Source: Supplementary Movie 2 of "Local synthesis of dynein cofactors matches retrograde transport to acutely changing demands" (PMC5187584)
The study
The authors grow rat embryonic (E15) dorsal root ganglion neurons in microfluidic chambers that separate distal axons from cell bodies, change nerve growth factor (NGF) in the axonal compartment only, and ask how cargo transport in axons is regulated and whether protein synthesis in the axon plays a part.

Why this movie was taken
It is the NGF withdrawal condition with vehicle only, without protein synthesis inhibitor. Axons were kept in 5 ng/ml NGF for 24 h, given DMSO for 2 h, then switched to NGF-free medium with 50 nM LysoTracker Green 15 min before imaging. LysoTracker labels acidic vesicles, in axons mainly late endosomes and autophagosomes. Single panel, a field of axons; colours look like an intensity scale (dark blue low, green to yellow high), though the paper does not define it. One image every 13 s for about 4 min, 19 frames. No clock or scale bar is printed, and the direction towards the cell bodies is not marked.

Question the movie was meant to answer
How do LysoTracker-labelled particles behave in axons after NGF is removed: which move, which way, and which stay in place?

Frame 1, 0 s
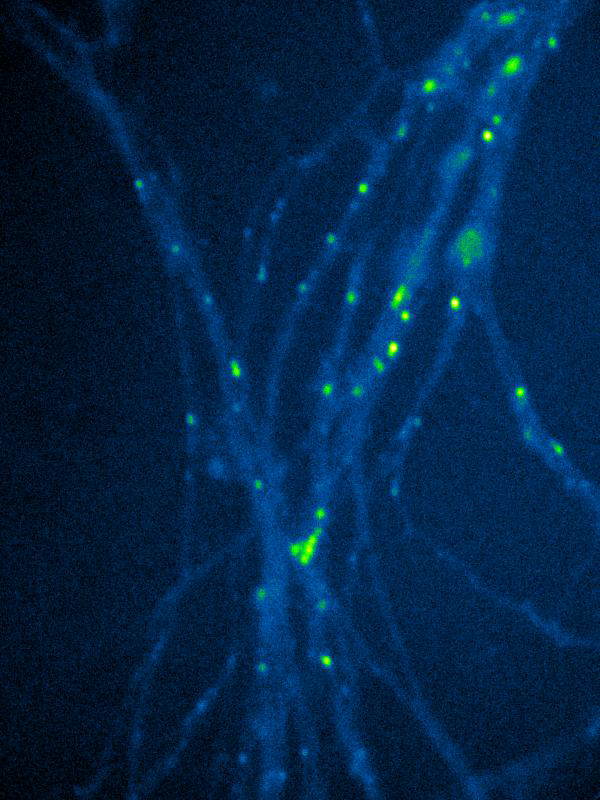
These are the distal axons of embryonic sensory neurons, cut off by the chamber from their cell bodies and running partly alone, partly bundled into fascicles that split and cross. The axons depend on NGF, which binds TrkA at their tips; signalling endosomes then carry the survival message to the soma. Along axonal microtubules, which in other work are oriented plus-end outward, dynein hauls late endosomes and autophagosomes toward the soma, acidifying them on the way, while kinesins drive cargo outward. The experiment asks how this traffic responds when NGF disappears, with the axon's own protein synthesis left intact; locally made transport regulators could plausibly adjust dynein within minutes.

About 15 minutes into withdrawal, the axons still look continuous, without the beading or fragmentation of degeneration. They hold many discrete acidic organelles, seen as LysoTracker puncta spaced along single axons and more crowded in the thick fascicle. Several organelles cluster where bundles cross, perhaps held up there or simply overlapping from different axons. The broad, weaker patch at a fascicle fork is too large for one vesicle; it may be a swelling full of organelles or an attached non-neuronal cell. One frame cannot separate moving from parked carriers, and the somal direction is unmarked.

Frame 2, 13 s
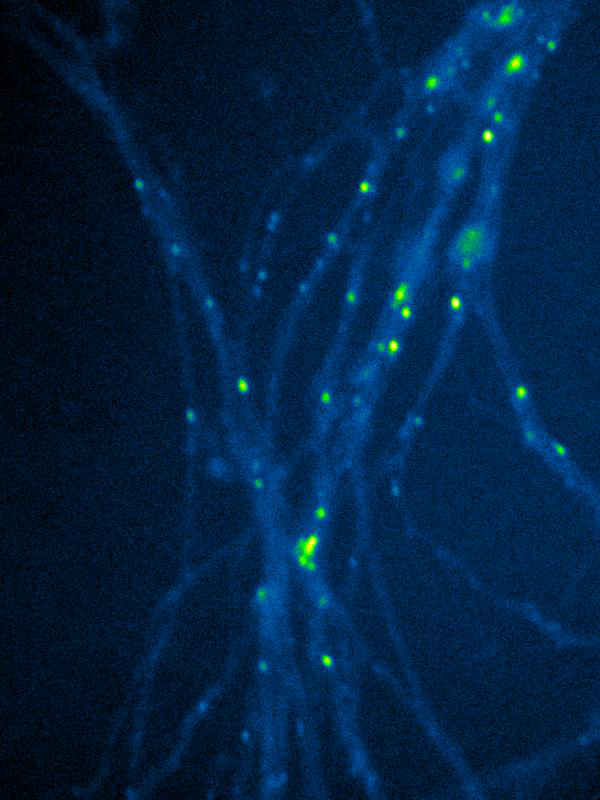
Already within 13 s the acidic organelles fall into two populations: most stay where they were, while a few travel along their axons. The brightest mover, in the long single fascicle, advances toward the crossing point; another, in a neighbouring bundle, takes a shorter step the same way. The longest steps, however, belong to dim carriers in fine axons between these bundles: one lone organelle runs the same way about twice as far, and two elongated signals each resolve into an organelle that stays and one shifted onward, more likely carriers leaving parked neighbours than fission. Beyond the crossing, a dim organelle in a thin branch has probably moved toward it from the opposite side.

Such runs suggest motor-driven travel on microtubules, and the stationary majority could be tethered, lacking engaged motors, or paused. In the thick fascicle, several dimmer organelles rearrange too much to pair reliably at this sampling. The cluster at the crossing changes shape but does not disperse, so at least some of its members are mobile. Without the somal direction, none of these runs can be called retrograde, nor attributed to NGF loss.

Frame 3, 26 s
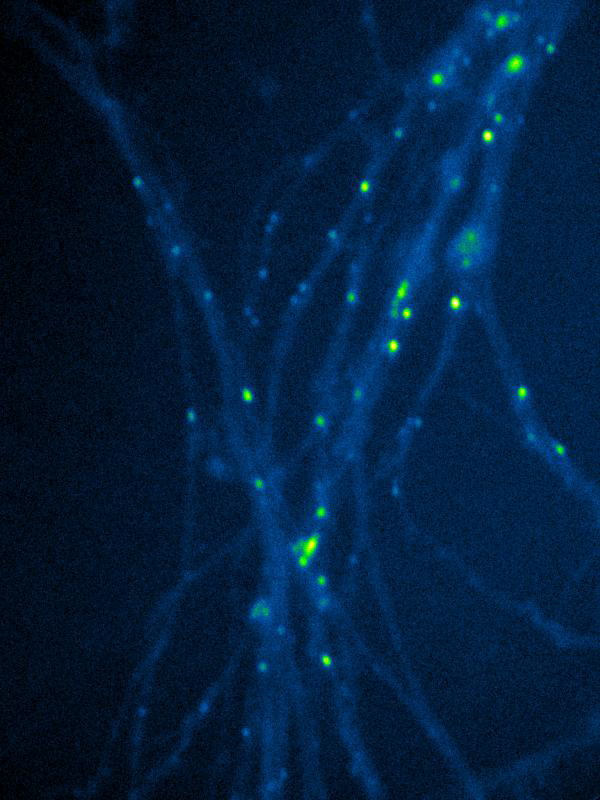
The axons keep moving a minority of their acidic organelles, and the larger runs in this interval share one direction. The longest are again made by dim carriers: two in the finest axons run on toward the crossing close behind one another, and one in the next axon, having left its parked neighbour upstream, passes a second parked organelle and keeps going. The earlier bright mover in the long single fascicle slows to a small step toward the crossing, while the one in the neighbouring bundle now takes a longer step. Such uneven progress, with neighbours parked in the same axon, fits carriers whose motors engage and pause, rather than bulk flow.

The cluster at the crossing loses its lower lobe as a discrete organelle appears just beyond it, so one member has probably left and continued the same way. An organelle arriving from the far side is less likely but possible. Farther along, a compact organelle is replaced by a broader, lobed signal, perhaps several organelles meeting or one going out of focus. Most bright organelles elsewhere stay parked, and candidates for opposite traffic barely advance.

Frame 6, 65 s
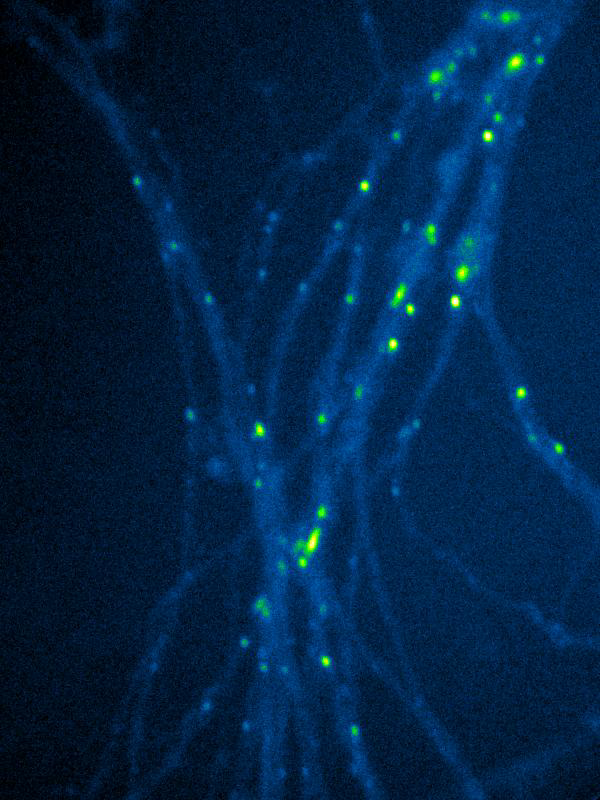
The axons now keep carriers in long, directed runs, mostly in the shared direction seen before. The organelle just beyond the crossing cluster travels on in near-equal steps, passing a parked neighbour, as expected of one with motors continuously engaged. In a fine axon, the dim carrier that left its stationary neighbours runs on toward the crossing in similarly long steps, while the pair in the finest axon moves on until only one signal is seen, so the two now overlap or one has gone on. The bright mover in the long single fascicle instead makes one fast run, then parks short of the crossing for the last two intervals.

One carrier goes the other way: in a thin branch beyond the crossing, a dim organelle that had hardly moved makes a run toward the crossing as long as those in the shared direction, so opposite traffic exists too.

In the thick fascicle, a compact organelle advances and slows, then appears as a doublet; a second one, probably from the parked group ahead, may have come the opposite way to meet it. A bright organelle also appears at the edge of the fork patch and stays; the patch loses about a fifth of its signal in the same interval, so the organelle probably emerged from it or came into focus.

The bias fits dynein-driven retrograde transport, the usual behaviour of late endosomes and autophagosomes, but that remains inference. Most bright organelles stay parked.

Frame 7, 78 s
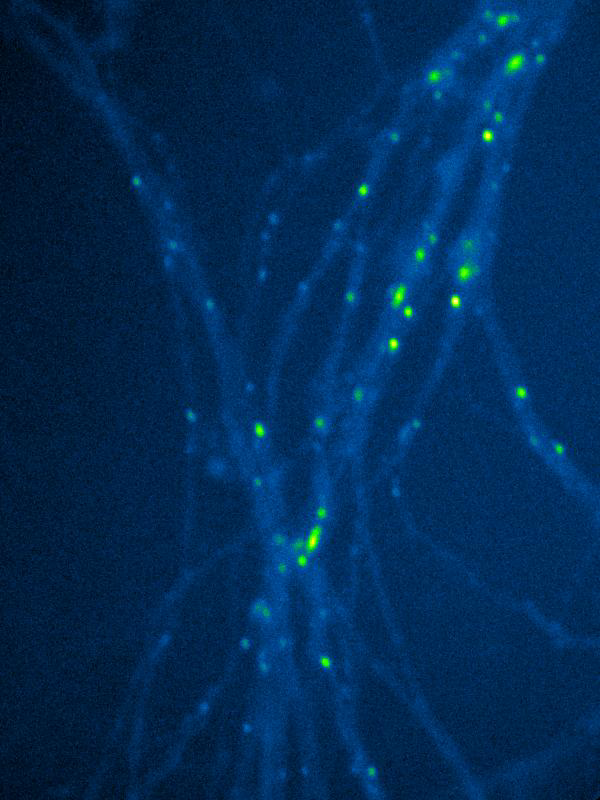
The axons keep two bright carriers running in the shared direction while most acidic organelles stay parked. The organelle that left the crossing area makes another long step down its axon, still without a visible stop, so its motors have probably stayed engaged over several intervals. In the thick fascicle, the doublet separates: a brighter organelle moves ahead toward the crossing and a dimmer one stays close to the meeting place. This favours two carriers that met or overlapped over fusion into one, though fission of a joined pair is not excluded, and which of the original two ran on is unclear.

Opposite traffic continues, since the dim organelle in a thin branch beyond the crossing makes a second, shorter step toward it. Carriers with opposite headings are therefore active at the same time, which drift of the field cannot explain.

The crossing cluster and the other bright groups in the thick fascicle hold their positions, with no new departures, which suggests tethering or unengaged motors rather than brief pauses.

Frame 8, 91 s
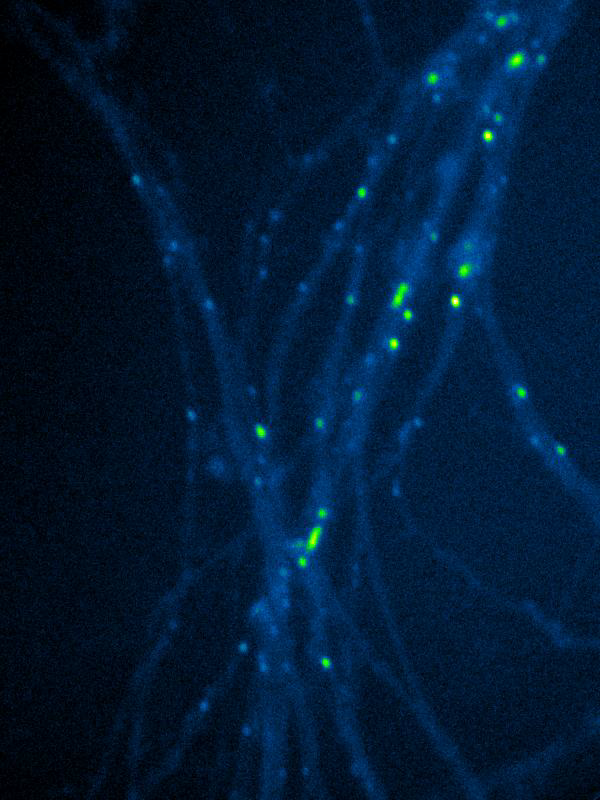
The carriers that were running keep going, and one catches up with a parked group. In the thick fascicle, the brighter organelle from the separated doublet leaves its position and the parked signal just ahead lengthens toward where it had been. It has most likely run in the shared direction and drawn level with the parked organelles, while its dimmer former neighbour stays behind. Whether it is stopped by contact, is passing in a different axon, or will fuse with them cannot be told yet; it keeps an elongated outline rather than merging into one round signal. Farther along that fascicle, a dim organelle turns up between the bright parked group and a lone parked organelle nearer the crossing, of unclear origin.

The carrier that left the crossing is no longer seen at the far end of its axon, so at its previous pace it has probably run out of the field. Opposite traffic persists, as the dim organelle in a thin branch beyond the crossing takes a third, again shorter step toward it.

The doublet just past the crossing fades, but other weak signals dim too, so this need not mean movement or loss of acidity. Most bright organelles remain parked.

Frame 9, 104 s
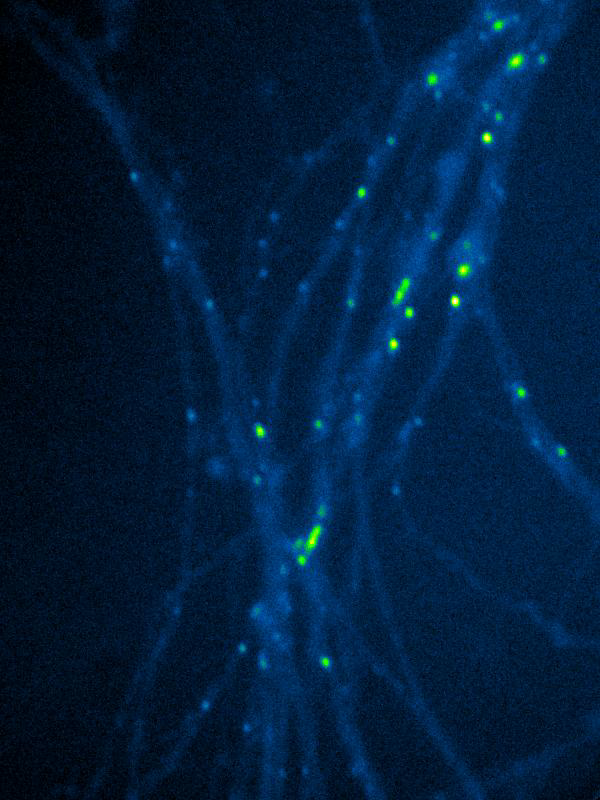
The axons keep nearly all bright acidic organelles parked, including those at the crossing and fork, and most of what travels is dim. In the thick fascicle, the carrier that caught up with the parked group has not emerged beyond it, and the joined signal stays elongated with little net advance. Contact or paused motors could hold it there, but passage in a separate axon is not excluded, and nothing yet shows fusion.

Farther along that fascicle, a lone parked organelle is now accompanied by a second dim one nearer the crossing, while the dim organelle seen behind it last time has faded from its place. The likeliest reading is that this carrier ran up and passed its parked neighbour in a single interval, probably on a separate track or axon; two overlapping organelles separating, or fission, would look similar.

Opposite traffic continues: the dim organelle in the thin branch beyond the crossing again steps toward it, though its steps keep shortening. The axons therefore carry acidic cargo both ways, with the stronger flow in the shared direction. The upper member of the crossing cluster dims without leaving, so it gives no clear sign of transport.

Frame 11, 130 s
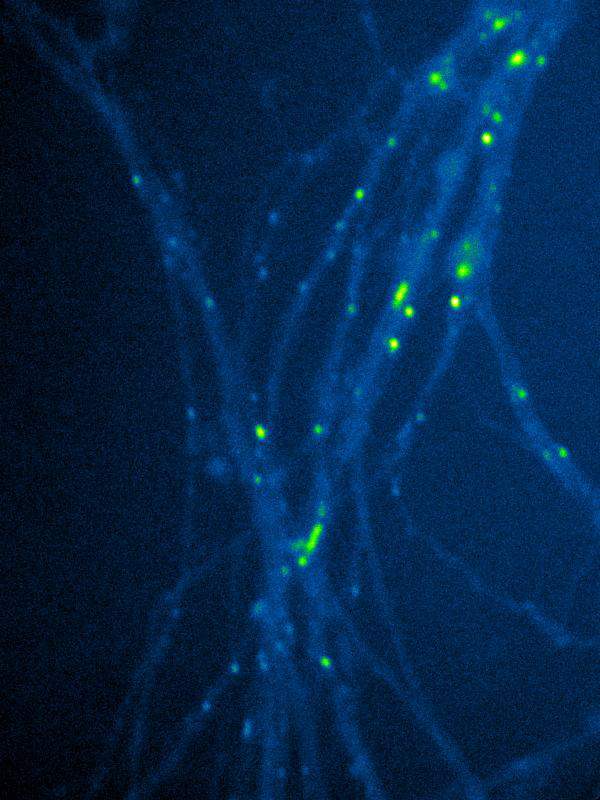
The axons sustain long-range transport: in the thick fascicle, the nearer of the two dim organelles seen last time runs past the level of the crossing and into a fine axon, covering similar distances in each of two successive intervals, the longest steps so far. Its partner stays behind, which supports separate carriers with different motor engagement. A run this sustained suggests one motor type dominating, plausibly dynein, though the somal direction remains unknown.

The carrier that had been moving against the shared direction advances once more in its thin branch, then slips back by about the same distance. Its shortening steps and small reversal fit opposing motors sharing one cargo, or a carrier reaching an obstacle. In a neighbouring thin branch, a different organelle that had crept along for some time now moves away from the crossing, slowly and then faster, while the one ahead of it stays put.

The joined signal in the thick fascicle becomes slightly more compact but releases no carrier, so its members may now overlap more closely; fusion remains unproven. The crossing cluster and most bright organelles stay parked.

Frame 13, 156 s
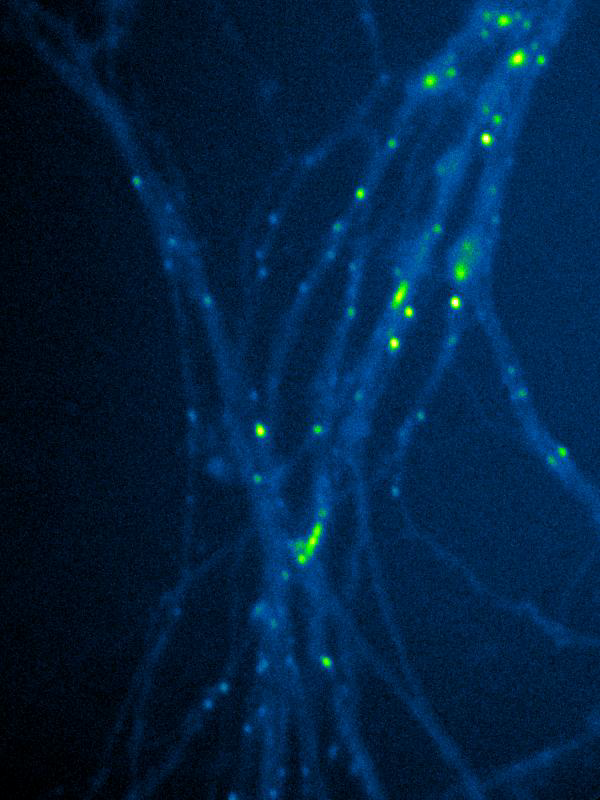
The axons go on moving a few acidic organelles, mostly faint ones, while nearly all the bright ones stay parked. In the thin branch beyond the crossing, the organelle that had begun moving away runs on toward its stationary neighbour, then stops just short of it for the second interval. Its speed fell to almost nothing within 13 s, so its motors may have disengaged or met an obstacle. The two remain separate, so contact or fusion is not shown.

Past the fork, a long-parked organelle proves to be more than one. Its signal had been fading and stretching toward the fork; now a dim organelle separates and lies on the fork side, having moved against the shared direction. What stays behind has only about a third of the site's opening signal while the other parked organelles nearby stay bright, so members probably separated, though some loss of acidity or focus may contribute. In the other branch, a dim organelle just past the fork creeps outward. In an upstream group, a dimmer organelle also separates from a bright one that creeps toward the crossing, so parked groups can loosen.

The runner in the fine axon past the crossing can no longer be identified. The joined signal in the thick fascicle and the crossing cluster release no clear carrier.

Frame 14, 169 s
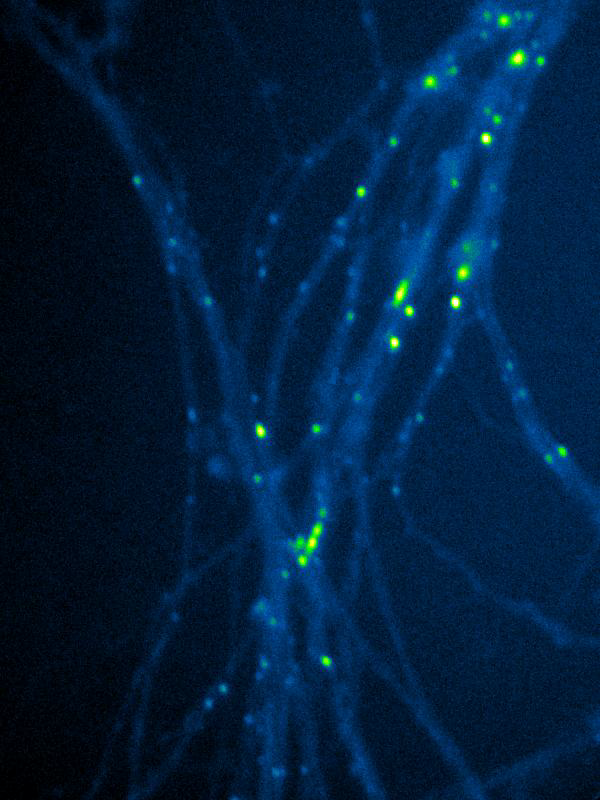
The axons now carry traffic against the shared direction within the thick fascicle itself, while most bright acidic organelles stay parked. The discrete organelle upstream of the joined signal, which had edged away from the crossing in the last interval, is gone from its place, and one of similar brightness appears farther from the crossing, at the edge of a weakly labelled patch. One fast run away from the crossing explains this best, since the joined signal gains no more than other parked organelles, which all brighten somewhat here. A new organelle emerging from the patch is less likely but not excluded. The run fits kinesin-driven movement if the shared direction is retrograde.

In a fine axon alongside, the lower of two dim organelles steps away from the crossing and closes on its neighbour, which shifts less the same way. Past the fork, the organelle that separated from the parked site edges a little farther toward the fork, whereas in the other branch a dim organelle gives way to two farther along, consistent with onward travel.

The crossing cluster resolves into separate beads without a clear departure, favouring several crowded organelles over one fused compartment.

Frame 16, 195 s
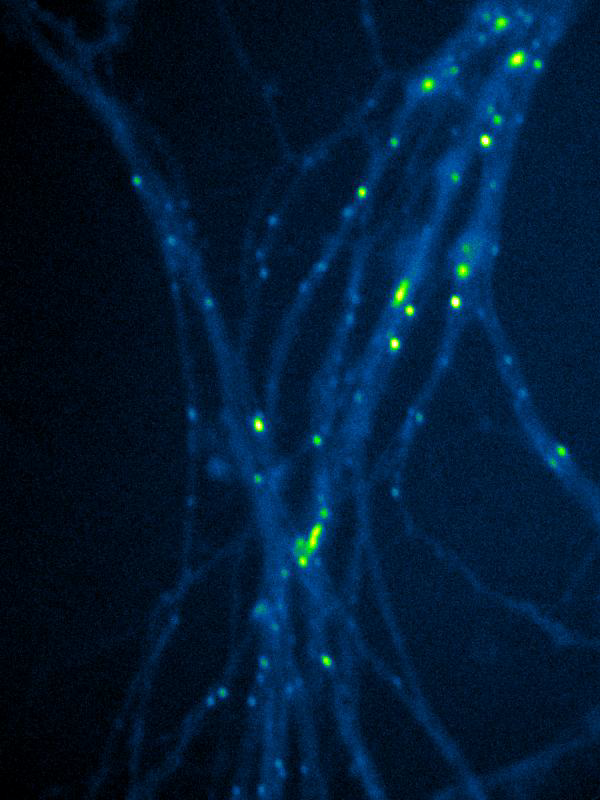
The axons again carry acidic organelles both ways, now even over neighbouring stretches of a single axon or narrow bundle. In a fine axon beside the thick fascicle, two close organelles separate: one makes lengthening steps toward the crossing, while the other hardly moves, then steps away. That is hard to explain by bulk flow or field drift and fits independently engaged motors, dynein and kinesin probably pulling opposite ways. The first had moved away from the crossing in the interval before, so one carrier can reverse.

In the next axon, the upper organelle runs toward the crossing and slows as it nears its parked neighbour, so the stronger movement there again follows the shared direction. A bright organelle long parked upstream of the crossing cluster also steps that way after one idle interval, so parking can be temporary. Past the fork, a dim organelle runs outward along its branch and stops beside a parked one.

The original clear mover, parked short of the crossing, shifts slightly back and elongates; it may have reversed, or the dim organelle behind it has joined it. A dim organelle appears in a branch beyond the crossing, of unknown origin. The joined signal, crossing cluster and most bright organelles remain parked.

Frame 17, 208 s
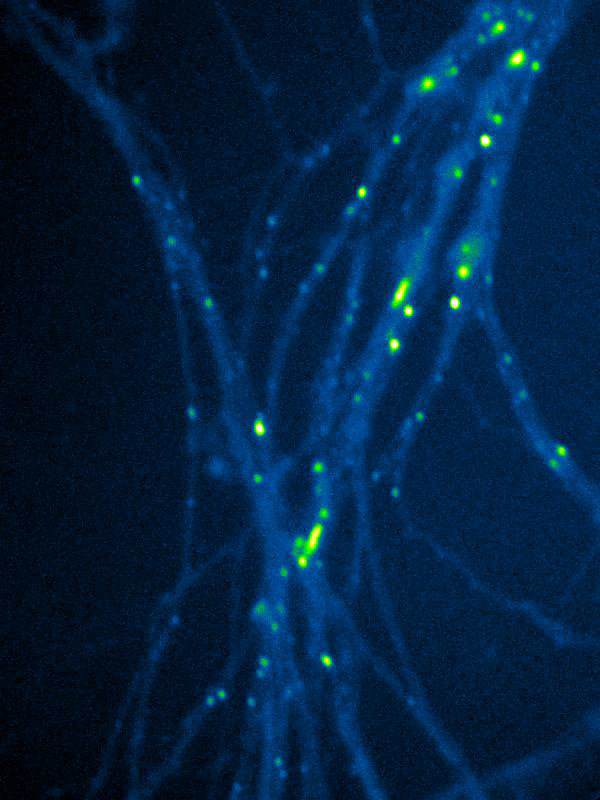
The axons keep carrying several acidic organelles at once in the shared direction. The bright organelle upstream of the crossing cluster, long parked before its recent step, now makes a longer run toward the cluster. Its motors have probably re-engaged, so parked organelles can still become carriers.

Past the fork, a dim organelle steps down its branch, and one in the neighbouring branch does the same while its partner stays put. The dim organelle that newly appeared in a branch beyond the crossing moves farther from it, so it was probably a carrier that had passed through. Another dim organelle turns up in the thick fascicle ahead of the bright parked ones; its source is unclear.

The original clear mover edges toward the crossing, leaving a faint signal behind, which favours a second organelle having joined it over the reversal suggested last time. The joined signal, crossing cluster and most bright organelles remain parked. The bias fits retrograde, dynein-driven transport, still without proof of somal direction.

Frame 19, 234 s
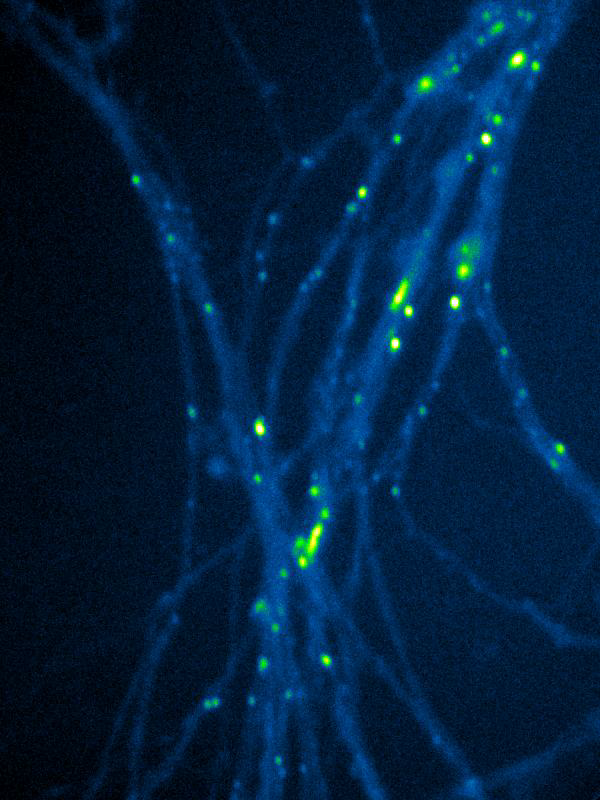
The axons again sustain traffic both ways, mostly in the shared direction. The bright organelle upstream of the crossing cluster keeps advancing in near-equal steps and exchanges order with a dim one, which then lies behind it. The two did not stay joined, so they probably use separate tracks or axons. In a branch beyond the crossing, the dim carrier runs on outward, then slows.

In the thick fascicle, a dim organelle advances toward the crossing in two steps while another still occupies the parked position behind it. Either the upstream one passed its neighbour, or the neighbour left and was replaced.

Farther up that fascicle, the organelle that had run to the weakly labelled patch steps on away from the crossing, then nearly stops. Past the fork, the organelle that separated from the parked site also edges closer to the fork. Both continue against the shared direction, plausibly kinesin-driven, so this is directed movement over several intervals rather than jitter.

A pair beyond the crossing draws closer without merging. The joined signal, crossing cluster and most bright organelles stay parked.

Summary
Distal sensory axons carry acidic organelles, mainly late endosomes and autophagosomes, along microtubules. In other work, dynein drives them toward the soma and kinesins outward. From about 15 minutes into NGF withdrawal, the axons stayed continuous for four minutes, as expected: even after 6 h without trophic support, cultured sensory axons show no obvious fragmentation [PMC6494423].

Most bright organelles stayed parked, notably at the crossing and in the thick fascicle, while a minority moved in starts and stops. In the long single fascicle, one ran toward the crossing and parked short of it by about 52 s. Over the first 65 s, dim carriers in fine axons made longer runs the same way. Another organelle probably left the crossing cluster at about 26 s and ran onward until about 78 s, and a fast dim carrier crossed much of the field between 104 and 130 s. Opposite traffic was present early: one carrier ran toward the crossing from beyond it between 52 and 117 s, then stalled. Others moved against the main flow past the fork from about 156 s and in the thick fascicle from 169 s. Upstream of the crossing cluster, an organelle that moved early and then lingered ran again between 182 and 234 s. Parking is therefore reversible, probably through changes in motor engagement or tethering.

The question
The movie largely answers which organelles move and which stay. About four in five of the positions holding discrete puncta at the start are still occupied at 78, 156 and 234 s. Fewer, often dimmer organelles move, mostly in one shared direction along the fascicles toward and past the crossing (13–78, 104–130 and 195–234 s). A smaller number go the other way, best seen at 65–117, 169, 195 and 234 s. The shared direction is probably retrograde, since moving autophagic vesicles in rat optic nerve are 85% retrograde [PMC11134632], but the somal side is unmarked. Sampling every 13 s leaves some pairings uncertain. In single fields, a slightly smaller share of discrete puncta is still in place after 26 s here (about 83%) than with NGF maintained (88%) or with withdrawal plus emetine (94%). That is the order expected if withdrawal mobilises carriers through local synthesis, but one field each, of differing brightness, cannot establish it.

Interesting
First, the brightest organelles tend to park, while many movers are dim: about nine in ten of the brightest puncta are still in place after 26 s, against under six in ten of the dimmer ones. Parked ones could be more acidic, larger or clumped compartments with fewer engaged motors. Confidence is moderate, because bright organelles also ran and dim ones drop out of detection; the same trend appears in the NGF-maintained field, so it is not specific to withdrawal. Tracking speed against size and ratiometric pH, with LAMP1, LC3 and cathepsin markers, would test this.

Second, organelles remain crowded at the crossing for the whole movie, although at least one probably left. The site may obstruct or tether cargo. The crowding is clear; its cause is not, since overlapping axons could produce it. Super-resolution or correlative electron microscopy, with microtubule, actin and mitochondrial labels, could separate these explanations.

Third, an organelle upstream of the cluster moved early, then only crept for about 150 s, then ran again. This could reflect renewed dynein activation or release from a tether. LIS1 is one candidate, since it stimulates retrograde transport of acidic organelles in adult rat sensory axons [PMC9025594]. The restart is fairly certain, its mechanism a guess. Faster imaging with tagged dynein regulators, plus acute dynein inhibition, would test it.

